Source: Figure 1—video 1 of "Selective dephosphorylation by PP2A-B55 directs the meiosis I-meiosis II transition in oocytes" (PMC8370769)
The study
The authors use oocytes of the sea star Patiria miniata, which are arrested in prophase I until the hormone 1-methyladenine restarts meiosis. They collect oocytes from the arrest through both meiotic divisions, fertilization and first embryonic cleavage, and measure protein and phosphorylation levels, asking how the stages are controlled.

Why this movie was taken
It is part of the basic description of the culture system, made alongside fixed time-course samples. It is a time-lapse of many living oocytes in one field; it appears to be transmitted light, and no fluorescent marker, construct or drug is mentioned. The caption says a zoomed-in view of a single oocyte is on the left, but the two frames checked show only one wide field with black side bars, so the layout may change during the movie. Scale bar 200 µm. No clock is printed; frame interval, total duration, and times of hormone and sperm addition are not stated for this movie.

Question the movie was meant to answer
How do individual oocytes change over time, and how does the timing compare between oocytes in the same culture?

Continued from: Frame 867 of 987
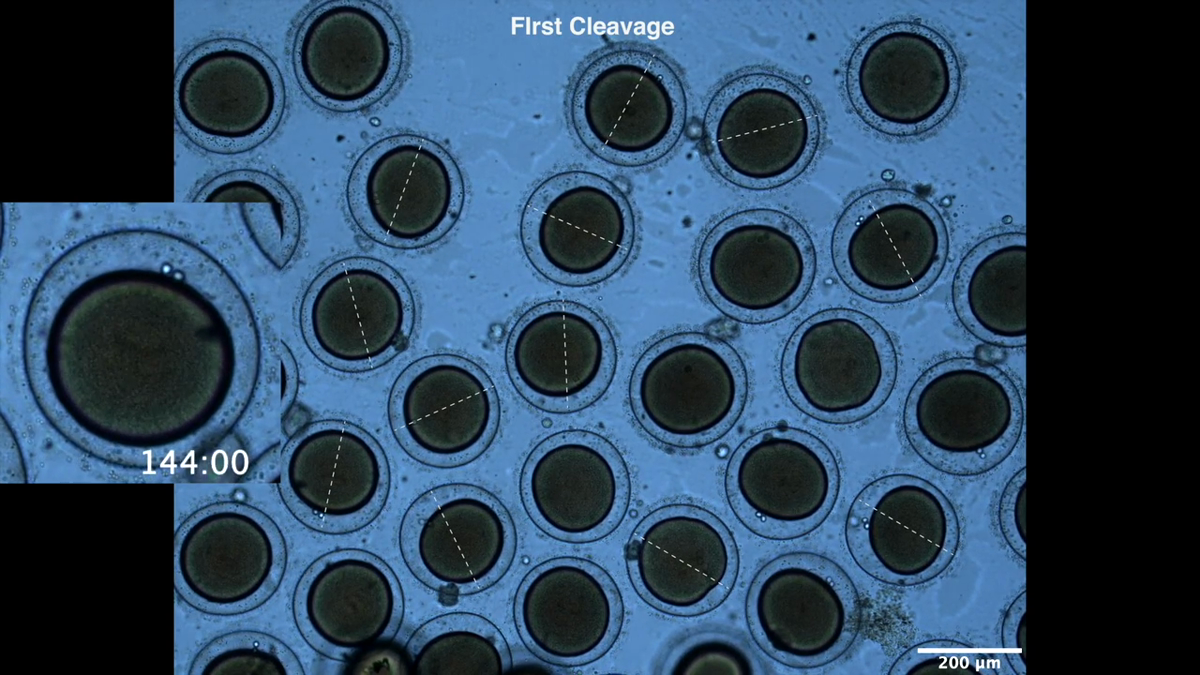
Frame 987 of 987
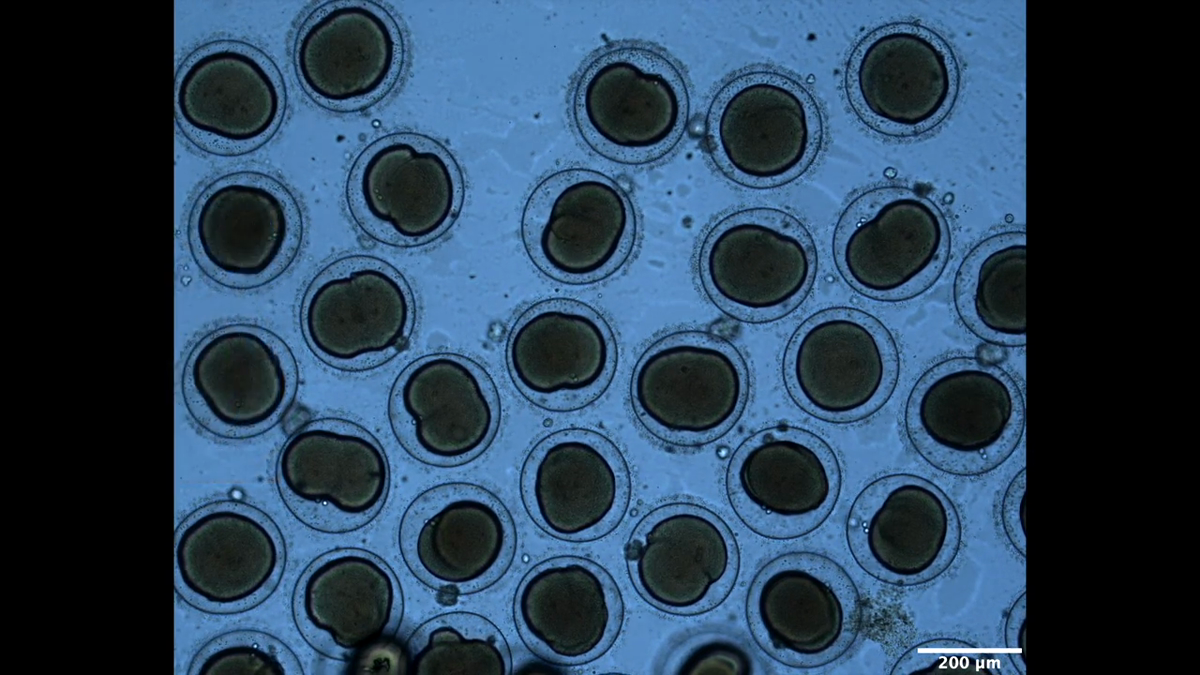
The zygotes enter first cleavage, about two hours after their envelopes began to rise. Only a few show a possible crease at 147:00. By 150:00 the magnified zygote is longer and flatter on its polar body side, and by 154:00 a notch lies beside the polar bodies, with little on the opposite side. Many others elongate and notch within those minutes, mostly along the authors' marked planes. This supports a furrow starting at the animal pole, probably because the anaphase spindle lies nearer that cortex and activates Rho and actomyosin there first.

Outline notches reach about 6–12 µm deep at 154:00–159:00. In most zygotes measured they then become slightly shallower by about 163:00, while the magnified zygote's stays about 10 µm deep. Furrowing may be stalling, or daughter cells may be pressing together behind a boundary the yolk hides. No marked zygote has clearly separated into two blastomeres by the end. Curved lines across some cells are probably tilted furrows. Several unmarked zygotes stay round, either late or cleaving along the line of sight. The angular one rounds up by 160:30, supporting a later schedule.

The ending, including a lobed, possibly abnormal cell at the lower edge, matches the opening preview. Its notches were therefore real furrows, and synchrony, good through meiosis, has loosened but largely held.

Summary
Patiria oocytes wait in prophase I with Cdk1–cyclin B restrained. In other sea stars, 1-methyladenine releases it; later falls and rises in its activity pace meiotic exit and mitosis. Here, reading the clock as minutes and seconds, oocytes became angular from about 06:00 while germinal vesicles were still intact. Nuclear rims blurred between about 14:30 and 17:00, and nuclei were largely gone by 22:30 as the cells rounded up. Fertilization envelopes rose from about 24:00 to 26:30 across nearly the whole culture, then widened with slowing speed to a gap of about 14 µm by 41:00, 17 µm by 52:30 and close to 20 µm by 79:00. The cell surfaces became faceted, then rounded up mostly between 54:30 and 59:30, probably approaching anaphase I. First polar bodies appeared from about 59:00 to 65:00, and second ones around 92:00–93:00. Zygotes then spent nearly an hour uncleaved, probably joining pronuclei and replicating DNA, while most became oval, peaking at 108:00–115:00, and smoothed again by about 137:00. First cleavage notches appeared from 147:00 and were deepest at 154:00–159:00. No marked zygote clearly separated into two blastomeres by the end.

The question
Largely answered for visible events. Individual cells pass through the same sequence: nuclear breakdown (frames 11–137), envelope lifting (137–181), first polar body (353–477), second polar body (477–601) and furrowing (867–987). Timing matches within minutes. For 19 zygotes that could be measured, half-rounding before the first polar body fell within about five minutes, and 16 of 21 reached their most oval shape after meiosis within about seven. Marked polar bodies also cluster within minutes, but about half the zygotes lack visible second polar bodies, probably because of orientation; the shared shape changes suggest that many unmarked cells keep the same schedule. Cleavage is looser: some zygotes stay round at the end. Hormone timing is unstated, so delay from stimulation cannot be measured. Spindles, chromosomes and pronuclei are hidden by yolk, and molecular synchrony is untested.

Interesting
1. The zygotes are smoothest just before each division: about 59:00, 89:00 and 137:00–144:00, ahead of the two polar bodies and the first furrows. Between these they become faceted or oval. Cortical tension may rise with each cycle, although envelope tethers, one of which seemed to snap at about 37:00, could shape the facets of meiosis I. Confidence is high for the pattern and moderate for the cause. Aspirating cells for tension, imaging myosin and removing envelopes would separate these explanations.

2. Flattening outlasts the second polar body. It keeps growing for about twenty minutes after the bud and then relaxes, in nearly the whole culture, including zygotes without visible polar bodies. A soft interphase cortex or slow contraction could explain this. Confidence is high for the timing and low for the cause. Live Rho and actin reporters, with ROCK inhibition, could test it.

3. The first furrow starts mostly on one side, beside the polar bodies where these are visible (frame 987). An off-centre spindle, or a more responsive animal cortex, could explain this. Confidence is fairly high for the one-sided start in the magnified zygote, moderate across the culture. Imaging microtubules while moving the spindle would show whether the furrow follows it.

